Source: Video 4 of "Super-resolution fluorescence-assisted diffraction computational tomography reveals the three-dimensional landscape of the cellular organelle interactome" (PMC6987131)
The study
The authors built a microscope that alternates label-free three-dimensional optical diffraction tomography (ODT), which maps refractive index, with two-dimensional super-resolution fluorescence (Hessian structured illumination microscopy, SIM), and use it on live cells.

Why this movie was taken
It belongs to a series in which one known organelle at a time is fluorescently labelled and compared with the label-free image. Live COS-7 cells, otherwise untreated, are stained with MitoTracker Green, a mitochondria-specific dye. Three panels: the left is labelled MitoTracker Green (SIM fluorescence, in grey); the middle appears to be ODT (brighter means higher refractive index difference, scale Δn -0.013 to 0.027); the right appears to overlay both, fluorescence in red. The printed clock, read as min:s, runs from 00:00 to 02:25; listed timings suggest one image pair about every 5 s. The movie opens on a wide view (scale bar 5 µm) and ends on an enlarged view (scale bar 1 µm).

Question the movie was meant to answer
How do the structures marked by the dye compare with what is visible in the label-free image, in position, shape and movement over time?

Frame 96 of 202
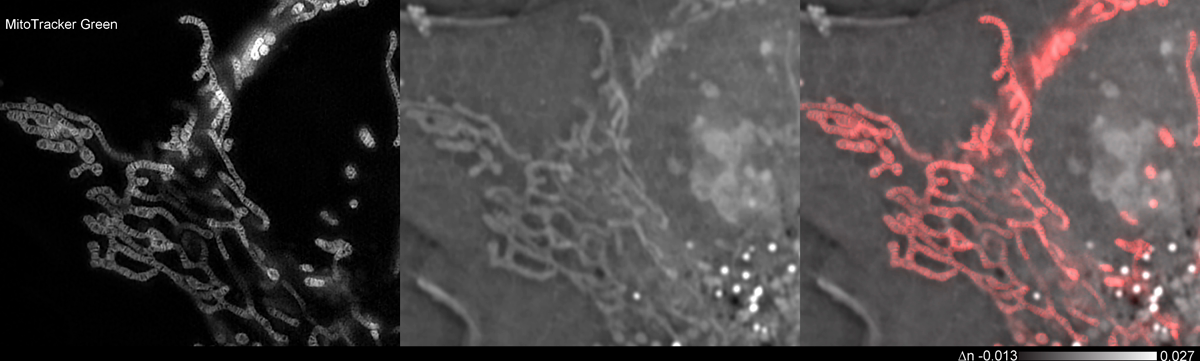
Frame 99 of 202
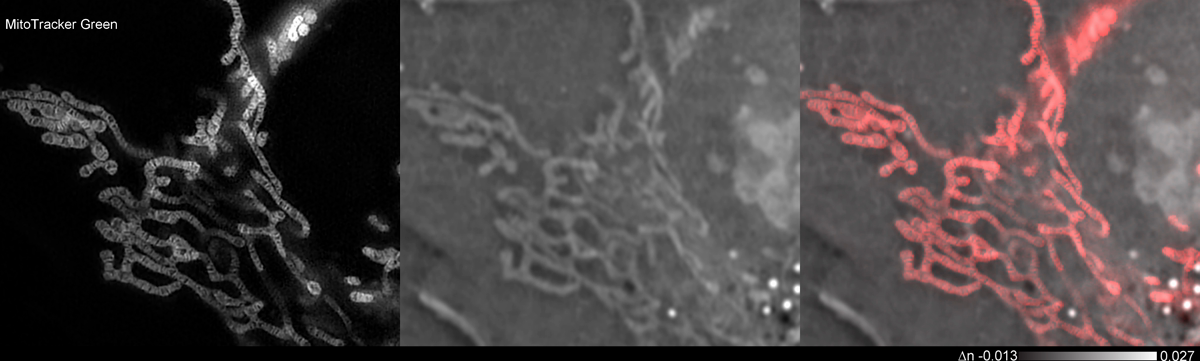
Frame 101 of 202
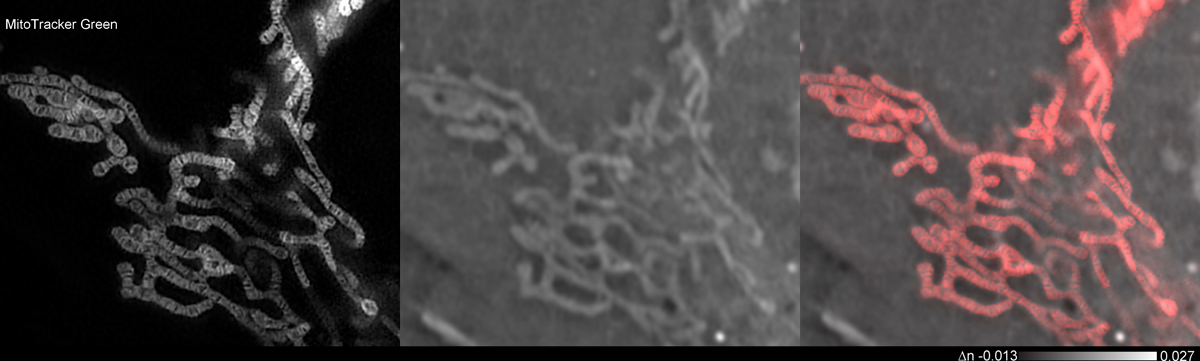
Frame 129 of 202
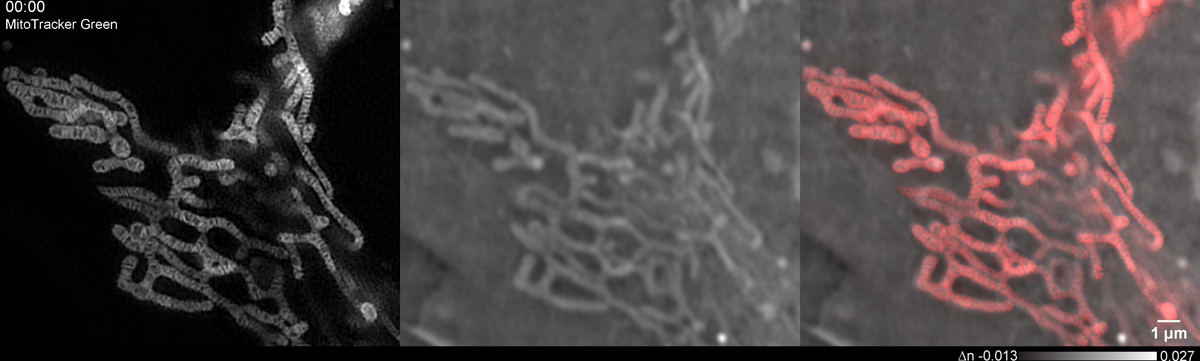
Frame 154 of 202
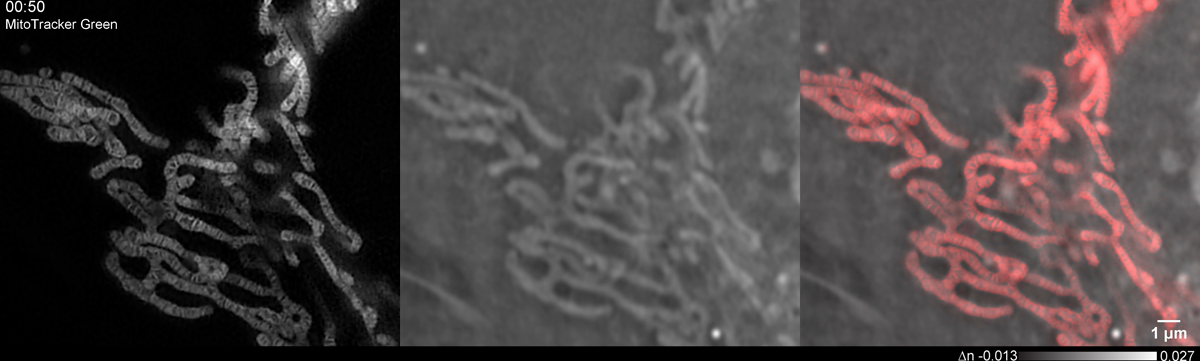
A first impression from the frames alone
Small, round, low-refractive-index body lying against the mitochondrial mesh. Seen: the label-free map shows a small dark spot, lower in refractive index than the cytoplasm around it, in the held view and at about 00:00-00:15. I can no longer pick it out clearly by 00:40. Other dark spots lie among the dense granules by the nucleus. The notes discuss only dense bodies. Inference: these could be watery vacuoles such as endosomes or macropinosomes, which would be unlabelled organelles touching mitochondria. Dark reconstruction halos beside bright granules are the main alternative, but this one looks somewhat separate from the nearest granule.

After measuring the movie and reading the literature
Watery vesicle beside mitochondria: already the paper's headline
One small, probably watery vesicle sits in the mitochondrial mesh in four successive images (about 15 seconds), and such vesicles and their contacts with mitochondria are already a main result of the paper the movie comes from.

What cannot be tested comes first. This movie gives one displayed plane and no vesicle marker, so a closed boundary in depth, fluid content, membrane contact and endosome type stay open for this body.

What is seen is one small dark body in the lower flank mesh, in 4 of 30 time points, 00:10 to 00:25. The long held view is only a freeze of 00:10. The body is 34-44 grey against 96-97 for its surroundings, a contrast of about -0.008 to -0.010 in index, and 0.6-0.8 µm wide. At 00:00, 00:05 and 00:30-00:40 the same place is an ordinary gap of 61-71 grey. The wide view of the same recording shows the same four-image episode.

Controls mostly favour a discrete body. The nearby granule has its dark ring 0.4-0.5 µm out, while the body is 2-2.6 µm away with a changing offset. Of 337 gap entries between tubules, six fall below 52 grey: the four target entries, and two entries of one other gap at 51.

Some results go against it. Two static spots at the lower-left margin are about as dark, and nothing below 52 grey remains anywhere in the view from 00:30 to 02:05, so the disappearance may partly be focus or contrast. Granule halos reach similar depth in the wide view, so dark dots among the crowded perinuclear granules are not secure vesicles. A small vesicle remains the best reading, at about 82%; a darkened gap is the main rival.

Similar round dark bodies appear in 4 of 4 other movies opened, and beside mitochondria in 2 of them. In the lysosome-dye movie dark minima carry no dye above background.

The source paper, PMC6987131, already makes this class its headline. It names dark-vacuole bodies, gives index below cytosol, about 43 per plane, mean size 1.56 µm and no acid-dye label. It shows them deforming, carrying and splitting mitochondria, times the contacts, tests endosomal markers and shows them in four other cell types. Its plotted contrast range, about -0.005 to -0.010, includes the value here. Fig. 3b prints this cell with a dark dot in the lower mesh, undiscussed.

What is left is a single unannotated example, smaller than the published mean, which a larger vesicle clipped by the plane would also produce. The observation stands with corrected timing; the watery-vesicle reading is likely but unproven for this body, and contact with mitochondria is unresolved. There is no new finding.

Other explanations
1. Ordinary mesh gap darkened by negative lobes of bright tubules and focus: about 12%. For: other gaps reach 51, and all spots below 52 fade together after 00:25. Against: four target entries 34-44; same gap 61-71 without it; disc off-centre.
2. Halo of the bright granule: about 3%. For: halo depths can match. Against: trough 0.4-0.5 µm out, body 2-2.6 µm away, offset changes. Still live for dark dots in the granule crowd.
3. Noise, compression or repeated frames: about 3%. Against: present in four distinct images and in both the wide and zoomed rendering.
Within the vesicle reading, macropinosome and endosome cannot be separated here.

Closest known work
PMC6987131 (source; opened and read): same cells, instrument and kind of body, with mitochondrial contact measured. Left over: one unannotated, smaller example. PMC10669708 (opened, keyword search gave no passage, so abstract only): massive vacuoles of engulfing senescent cancer cells by tomography and Raman; far larger, different origin. PMC6004010 (abstract only, not opened): combined ODT and SIM; the abstract mentions no such vesicle. Searches for later papers on dark-vacuole bodies returned only the source.

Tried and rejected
Granule halo (profile, offset): rejected for this spot by position, not depth. Mesh-gap lobe (337 entries): disfavoured, not excluded. Counting perinuclear dark dots as vesicles: rejected, halos overlap. Darkness alone as a criterion: rejected, two static margin spots are as dark. Frames 101-128 as persistence: rejected, a freeze. Later dark dots (00:35-01:55) as the same body: not tracked; 5 s spacing and one plane make identity unsafe.

